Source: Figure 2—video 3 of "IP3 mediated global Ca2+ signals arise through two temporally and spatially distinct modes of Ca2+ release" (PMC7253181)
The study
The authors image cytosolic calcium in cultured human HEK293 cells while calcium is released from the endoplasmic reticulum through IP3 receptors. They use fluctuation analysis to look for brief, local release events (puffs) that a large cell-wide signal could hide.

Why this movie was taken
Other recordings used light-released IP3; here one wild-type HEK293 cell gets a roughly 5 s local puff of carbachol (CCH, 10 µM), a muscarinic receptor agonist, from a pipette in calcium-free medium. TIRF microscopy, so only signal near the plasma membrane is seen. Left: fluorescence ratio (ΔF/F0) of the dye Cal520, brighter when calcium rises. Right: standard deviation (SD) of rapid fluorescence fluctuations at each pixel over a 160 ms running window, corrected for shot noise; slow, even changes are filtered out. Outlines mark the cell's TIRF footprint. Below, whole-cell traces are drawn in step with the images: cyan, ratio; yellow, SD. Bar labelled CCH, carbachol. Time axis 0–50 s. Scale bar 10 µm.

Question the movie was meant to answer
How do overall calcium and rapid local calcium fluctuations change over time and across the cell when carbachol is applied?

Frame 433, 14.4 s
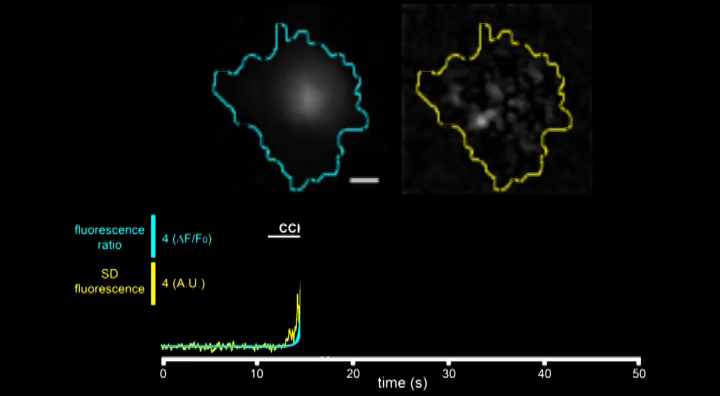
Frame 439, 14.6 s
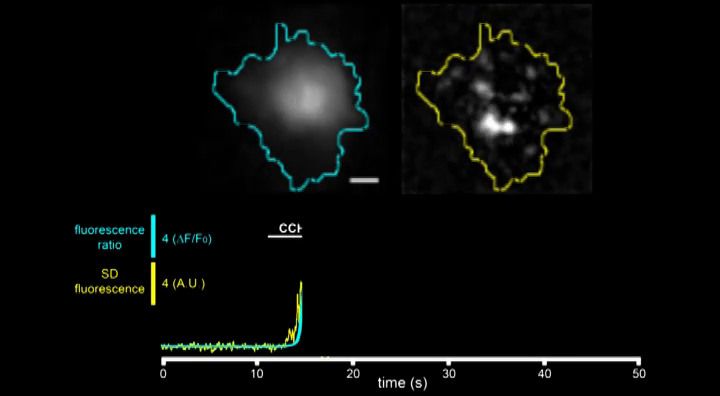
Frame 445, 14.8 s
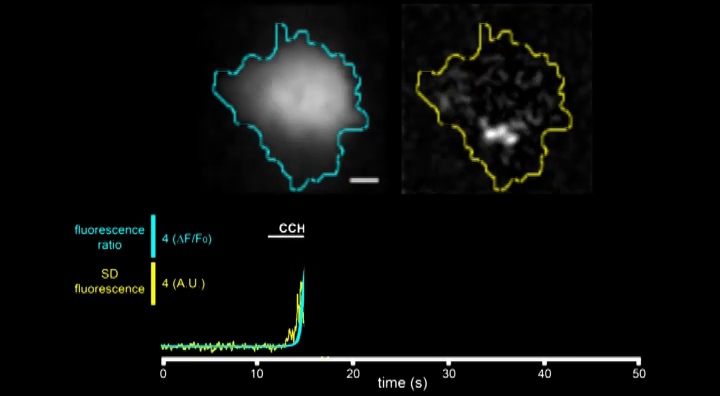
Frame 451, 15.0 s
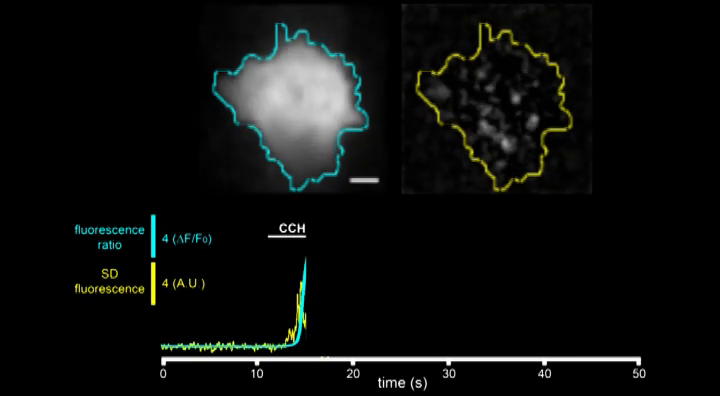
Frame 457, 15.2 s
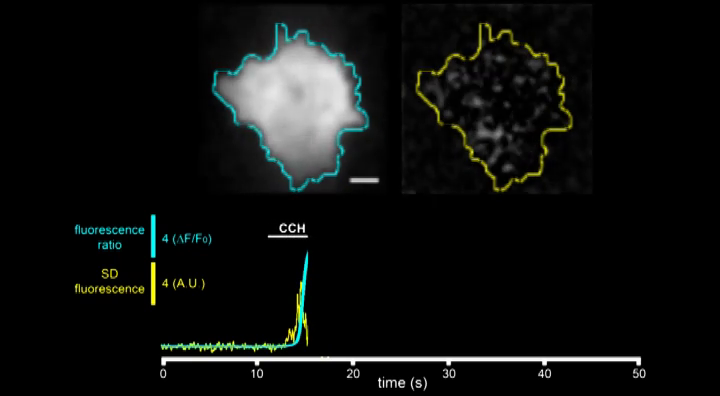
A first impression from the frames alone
The global rise starts as a smooth central glow about 10 µm from the strongest puff sites. Frames: at 14.3-14.8 s the ratio grows from one round, smooth focus in the middle of the footprint, where SD is weak. The brightest SD foci sit about 10 µm away, in a region still dimmer in ratio. Knowledge: if near-membrane puffs were the main calcium source, the ratio should rise first and most around them. Inference: the bulk rise may come from a second release mode or place, such as deeper or perinuclear ER that gives no rapid flicker near the membrane. Diffuse low-level release or deep light reaching the camera could also explain it.

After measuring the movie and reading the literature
Calcium glow peaks away from strongest flicker spots
In this one human cell given carbachol, near-membrane calcium climbs first as a smooth spot about 10 µm from where rapid flicker becomes strongest, but flicker is also high at the spot while it starts, so a separate puff-free origin is not shown.

Two needed tests could not be run: imaging depth (only one plane exists), and a chance test for the distance between glow and flicker. Nothing below depends on knowing the depth, and the cause stays untested.

Carbachol releases calcium in this HEK cell through IP3 receptors. The first reader saw the ratio start as a smooth central glow some 10 µm from the brightest flicker, and suggested a puff-free mode or place.

The displacement is there, in one of one carbachol cell. The ratio maximum stays put from 13.83 to 14.73 s while the flicker maximum is mostly 10-15 µm away. At 14.3-14.9 s flicker peaks at 103 grey levels, against 22 at the glow, yet ratio there is 52 against 141. In five photoreleased-IP3 cells with full stores the two maxima are also 6-15 µm apart at 10-30% of the rise, but only three have a compact central glow. Distance alone is weak evidence: ionomycin and store-depleted cells with little flicker give 14-18 µm.

The claim that flicker is weak where the glow begins fails. At 13.8-14.3 s, flicker in a 3 µm disk there is at the 98th percentile. It may include spill-over from nearby puffs. Small ratio maxima on puff sites come first, at 13.3-13.5 s. In three of five photorelease cells flicker at the early ratio maximum is also at or above the 97th percentile.

Other measurements favour smooth release. The glow climbs most steeply when its flicker is low, 14.43-14.53 s. Flicker blurred by 5 µm still peaks 7-10 µm from the glow. The profile is defocus-like, though a small shallow source with diffusion could look the same.

Artefact is not wholly excluded. Flicker at the lower puff site follows the local rate of rise (r 0.81) and one simulated filter leak (0.61; 0.00 for a zero-phase filter). Flicker is computed on raw fluorescence, ratio is normalised. One receptor-null cell given ionomycin shows no central glow.

Best explanation (inferred, about 50%): a central focus mixing puffs and smooth release. A deep, puff-free source stands at about 35%. The paper already names diffuse release and an interior rise with a quarter of the peripheral flicker, and its Fig 1 supplement 3A shows a similar glow with displaced foci. Fig 2F, this cell, has whole-cell traces only. Figs 6 and 8, with other carbachol data, were not opened. What is left as new is a spatial detail in one cell.

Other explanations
1. Deep or perinuclear puff-free release seen through imperfect TIRF, about 35%. For: low SD during the steepest rise; exponential or defocus-like profile fits better than gaussian; light outside the footprint is about 10% of the inside mean; the glow sits at the 10th percentile of plateau ratio (also 8th in replete, 5th in Fig 1 cell; but 23rd in fast, and 63rd and above in slow and intermediate). Against: high SD at the focus at its start. Diffusion from a small shallow source gives a similar profile. The needed multi-plane test cannot be run.
2. Display, F0 or processing artefact, about 10%. SD is on raw fluorescence, ratio is normalised. The SD signal at the lower puff site correlates 0.81 with the local rate of rise and 0.61 with simulated causal-filter leakage, so ramp leakage into the brightest SD foci is not excluded; puffs driving the local rise would give the same. Leakage was simulated from about 10 Hz data and not calibrated in SD units, so its size is untested. Against: baseline SD noise, a rough F0 proxy, is similar at glow (5.9) and puff site (6.6); smoothed ratio peaks at 243 of 255, so no plain saturation; no central glow with ionomycin (1 cell, other genotype, slow stimulus).
3. Carbachol delivered locally above the centre, about 5% as sole cause: pipette position over the cell is not given. Against: similar glows in 3 of 5 uniformly photoreleased-IP3 cells.

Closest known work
Nearest: PMC7253181 (source, opened in large part). Same cells and stimulus, two release modes, interior rise with little flicker; differs in not mapping the start of the rise against puff sites. PMC5702060 (opened in passages): 10 µM carbachol in HEK293 evokes puffs that become waves; no flicker-versus-bulk map in what was read. PMC8302619 (opened in passages): proposes that puffs from licensed near-membrane receptors ignite unlicensed receptors; no such spatial sequence in what was read. PMC5686115 (abstract opening only): signals initiate at immobile receptors beside the plasma membrane. Left as new: only the measured displacement and order in one carbachol cell, with partial support in photorelease cells.

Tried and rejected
Filter leakage as source of central SD: correlation with simulated leakage -0.40 and -0.13, with dR/dt 0.22; but at the lower puff site 0.61 (causal filter), 0.00 (zero-phase) and 0.81 with dR/dt, so leakage is not rejected there. Travelling front: threshold radius grows about 25 µm per s, but amplitude growth of a fixed profile gives the same, so no speed is claimed. Store-depleted cell as puff-free test: highest early ratio near an edge beside bright neighbours, not decisive. Replete-cell mask failed, redone with convex hull. Fig 1 cell at 1-10%: dominated by a dim edge process, dropped. The first intermediate-cell run was also taken over by an edge; trimmed mask used. One plot failed. No random-position null for the glow-SD distance was run; no calls remain.

